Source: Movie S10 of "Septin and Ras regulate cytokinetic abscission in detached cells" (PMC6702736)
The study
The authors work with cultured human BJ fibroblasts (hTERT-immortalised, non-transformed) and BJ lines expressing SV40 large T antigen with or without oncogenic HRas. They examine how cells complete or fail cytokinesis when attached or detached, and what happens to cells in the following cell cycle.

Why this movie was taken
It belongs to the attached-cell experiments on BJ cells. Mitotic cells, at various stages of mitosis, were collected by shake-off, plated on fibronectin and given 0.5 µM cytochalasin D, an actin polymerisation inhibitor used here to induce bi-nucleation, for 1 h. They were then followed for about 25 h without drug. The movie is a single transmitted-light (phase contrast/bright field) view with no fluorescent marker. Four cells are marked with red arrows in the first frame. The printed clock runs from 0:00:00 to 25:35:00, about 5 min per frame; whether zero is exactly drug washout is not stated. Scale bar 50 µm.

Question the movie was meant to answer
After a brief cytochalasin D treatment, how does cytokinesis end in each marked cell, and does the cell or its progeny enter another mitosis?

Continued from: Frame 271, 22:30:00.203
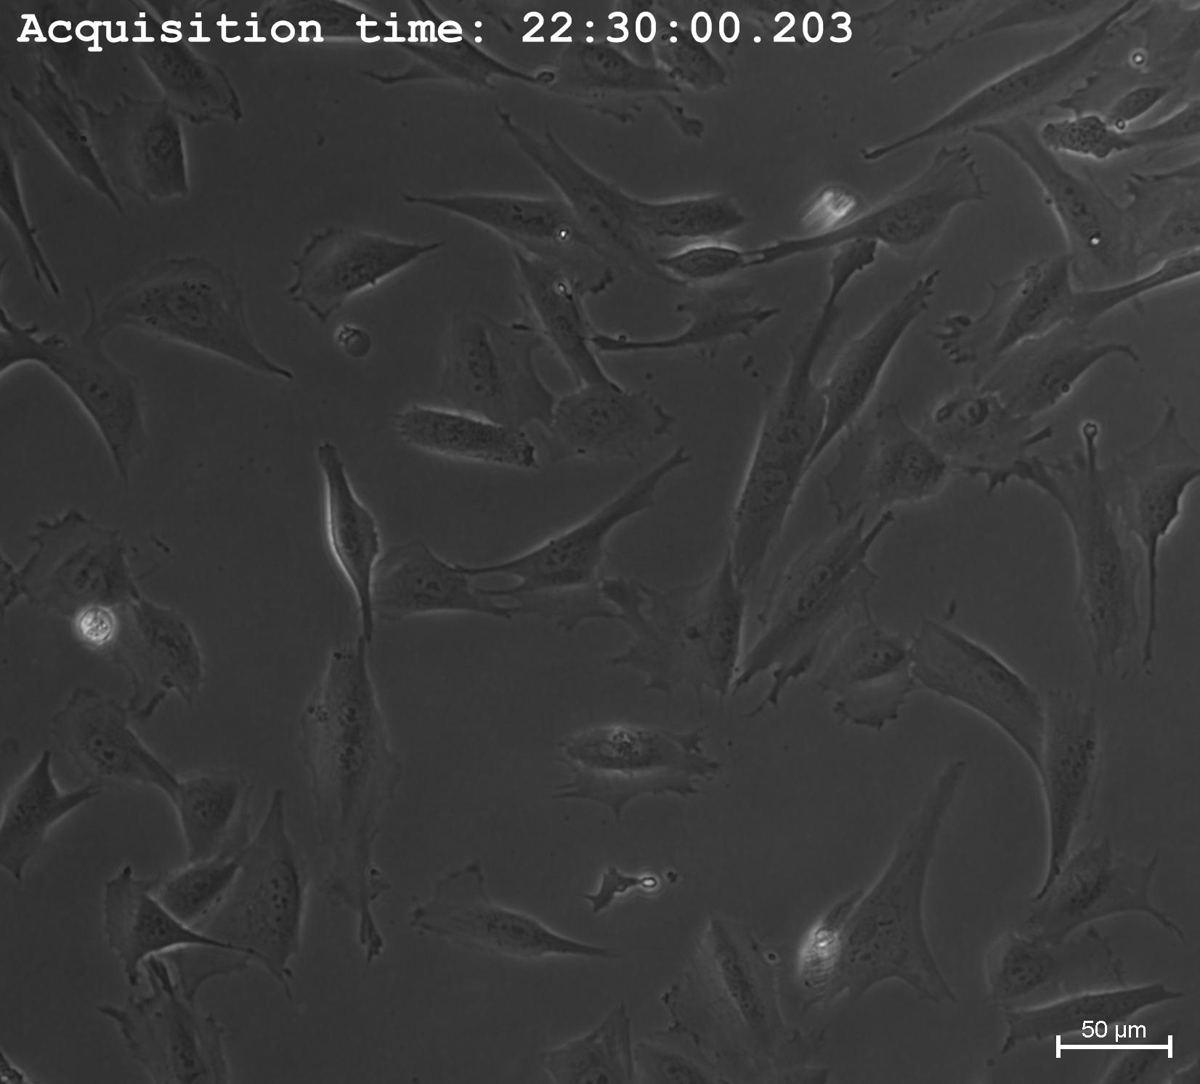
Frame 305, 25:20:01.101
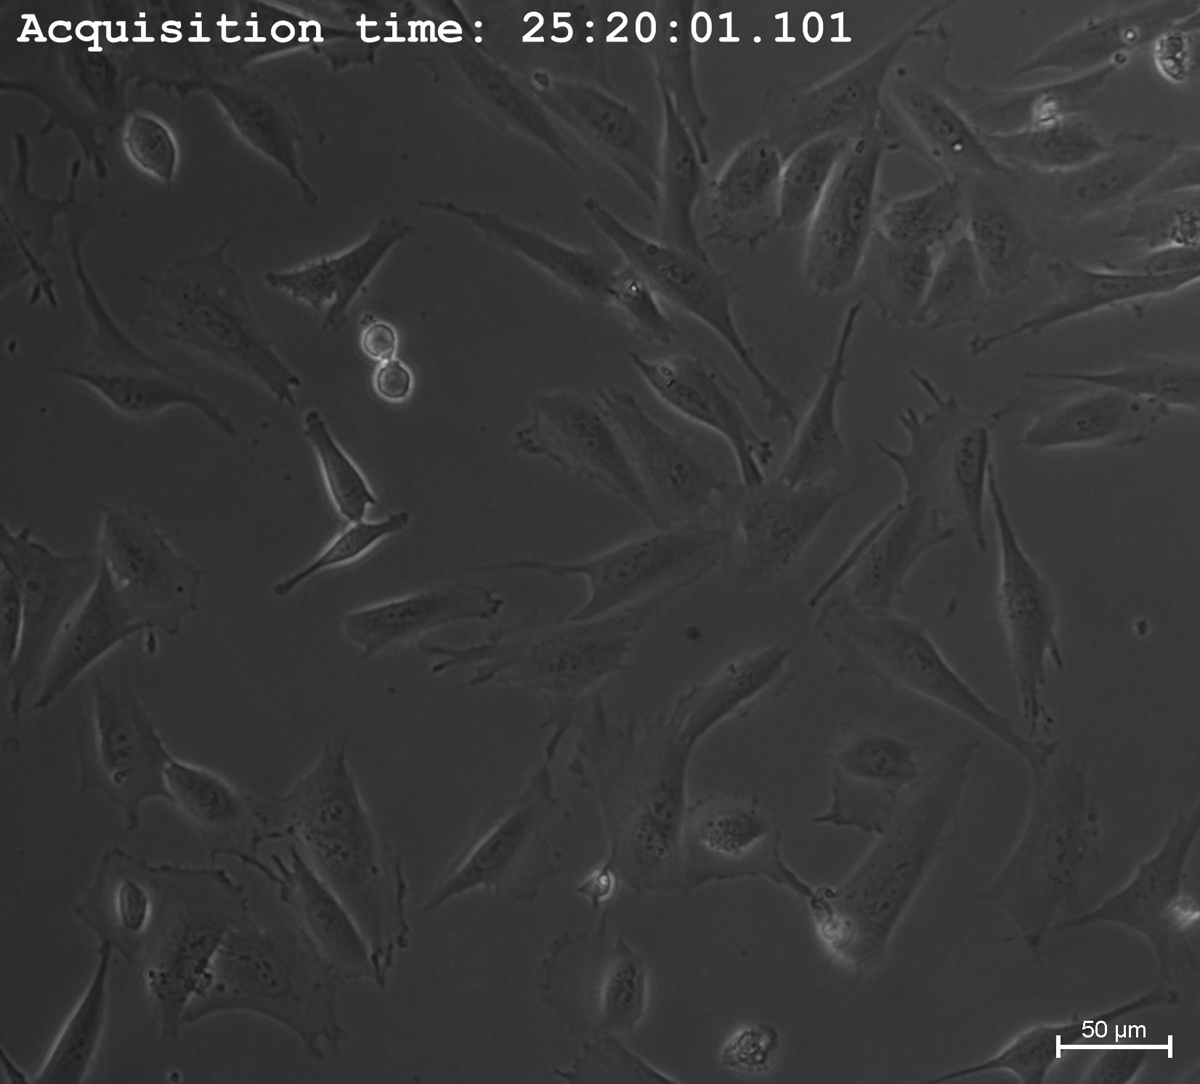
Several fibroblasts now re-enter mitosis, including progeny of a marked cell. The slender cell left of centre, which descends from the marked upper pair at upper left, rounds to a bright lemon shape by 23:00 and is two round daughters by about 23:20. They then respread but still meet at a narrow contact at 25:20, so the furrow closed while abscission remains unproven. A marked cell that completed cytokinesis has thus had a daughter divide roughly one cycle later.

Other, untraced cells follow. In the upper right, a spindle-shaped cell cleaves by 23:45, and a bright sphere above it becomes two daughters by 24:10. A cell at upper left divides by 24:55 and one in the upper centre by 25:00. Another, rough-edged beforehand, contracts by 24:25, is a bright oval by 24:55 and two touching spheres by 25:20, so a rough edge does not rule out approaching mitosis. Each visible furrow closes within about one or two frames, so spindles and contractile rings have recovered.

The two binucleate marked cells do not join this wave. The left one remains long and flat with two nuclear profiles, and the right one keeps remodelling at lower centre; neither rounds.

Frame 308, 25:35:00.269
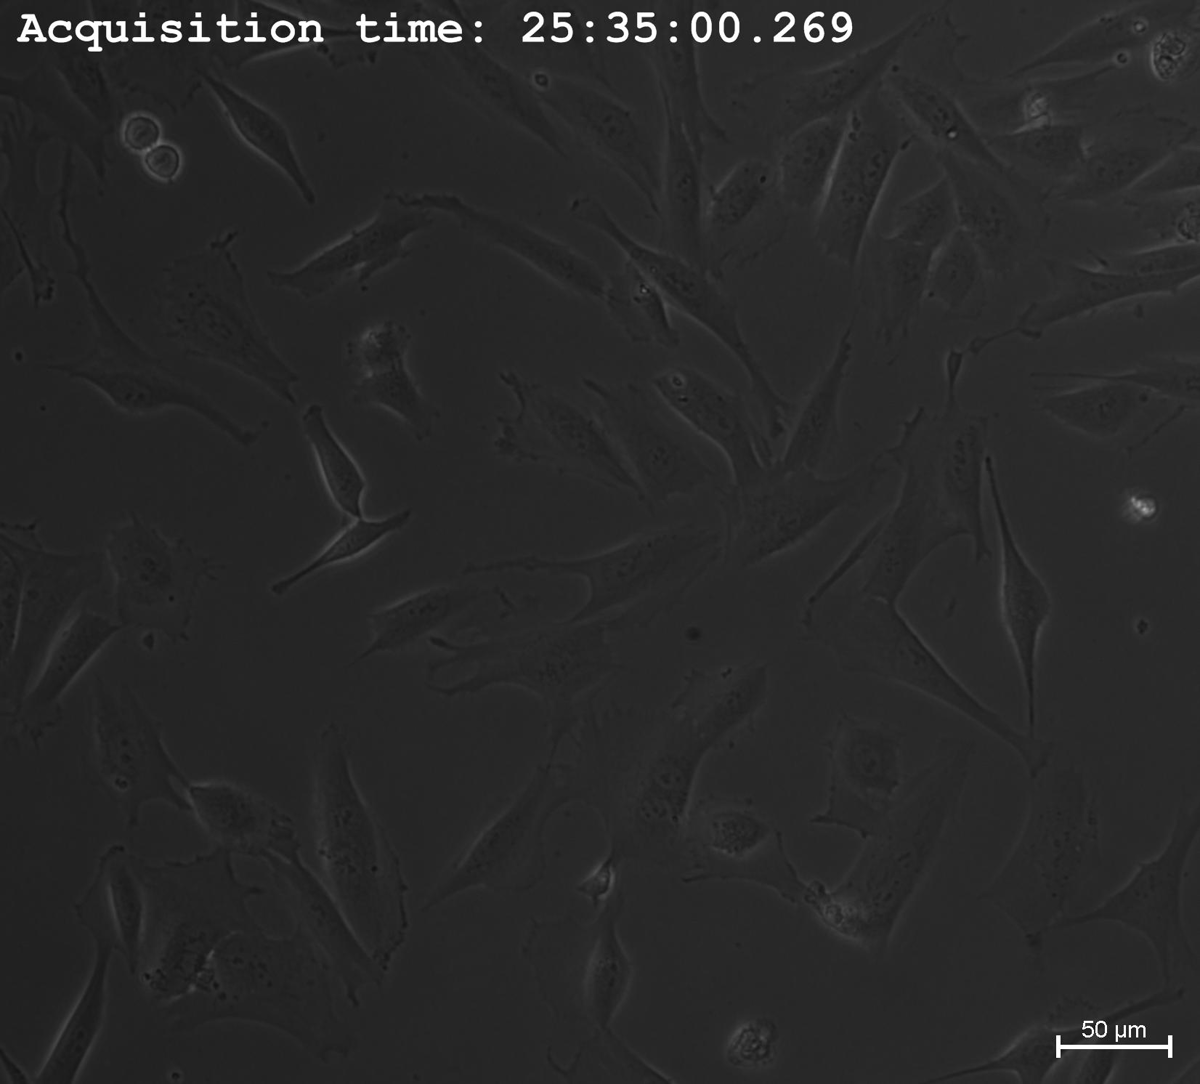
Yet another division joins the late wave. The compact oval at upper left is still a single lens at 25:25, but by 25:30 it is two touching round daughters of similar size, each crossed by a dark bar that is probably its segregated, still-condensed chromosomes. Most of furrow ingression therefore fits within about five minutes, showing a fast, effective contractile ring a day after cytochalasin.

The daughters seen as spheres at 25:20 already respread, as falling mitotic cortical tension and renewed adhesion probably let actin push their margins outward. The lower one loses its round outline first and is flat by 25:30; the upper follows by 25:35, still touching it. The sister pair descended from the marked upper pair keeps its narrow contact about two hours after cleavage, consistent with an unsevered bridge or simple adhesion.

These late divisions are bipolar and yield two daughters. Both binucleate marked cells end the record flat and undivided, each still with two nuclei, so neither has re-entered mitosis within about 25 hours. That could be an arrest or a longer cycle; phase contrast cannot tell them apart.

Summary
BJ fibroblasts divide by assembling an actomyosin ring between the separated chromosomes, then respread through actin-driven protrusion and integrin adhesion. After cytochalasin D this machinery recovered, but too late for some cells. Within 40 minutes an unmarked round cell cleaved, while the marked left cell spread undivided and the marked right pair merged into one body as its furrow regressed. Two nuclei were clear in the right cell by 0:50 and apparent in the left by 1:20. Both marked upper-left pairs came apart instead. An unmarked cell, probably collected in interphase, divided by 5:15.

From about 6 to 22 h the cells mostly migrated, with one possible division at the upper-right edge near 14:15. Protrusion pulled against rear adhesions until tails released or tore. Both binucleate cells polarised, migrated and repeatedly changed shape, so failed cytokinesis did not block motility. Seven clear two-daughter divisions followed, at about 23:20, 23:45, 24:10, 24:55, 25:00, 25:20 and 25:30, roughly one cell cycle after shake-off. The first was in a daughter of a marked pair; both binucleate cells stayed undivided.

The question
This movie largely answers it. The marked left cell failed cytokinesis without a visible furrow. The right pair failed by furrow regression: joined at 0:25, one body by 0:40, binucleate by 0:50. The lower upper-left pair lost its last visible tether by 1:35 and the upper pair separated by 2:50, each member with one nucleus, which fits completed abscission although the cut itself was not seen.

For re-entry, one daughter of the upper pair divided into two at about 23:20. Neither binucleate cell rounded up by 25:35. The other three daughters of the marked pairs were not followed to the end. Two binucleate cells are too few to show an arrest, and a longer cycle remains possible. In other human fibroblasts, cytochalasin-induced division failure was followed by G1 arrest, which that study attributed to drug damage and not to tetraploidy itself (PMC554097).

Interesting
First, the binucleate cells kept moving for a day without rounding while mononucleate cells divided around them. I am confident of the two tracks, not of the cause. A FUCCI reporter with p53 and p21 imaging, in many binucleate and mononucleate cells from the same dish, would separate arrest from delay.

Second, the migrating right cell apparently left a rod of cytoplasm attached to the substrate (11:15–11:55), so its adhesions may outlast the cytoplasm's strength. I am fairly confident of the rod, less of its cause. Paxillin, F-actin and membrane reporters, with traction force imaging and myosin inhibition, could test this.

Third, sisters formed at 23:20 still met at a narrow contact at 25:35, after both respread. This could be an unsevered bridge or ordinary adhesion; I cannot tell which. Tubulin and CHMP4B imaging, with photobleaching of cytoplasmic GFP in one sister, would show whether they remain connected.

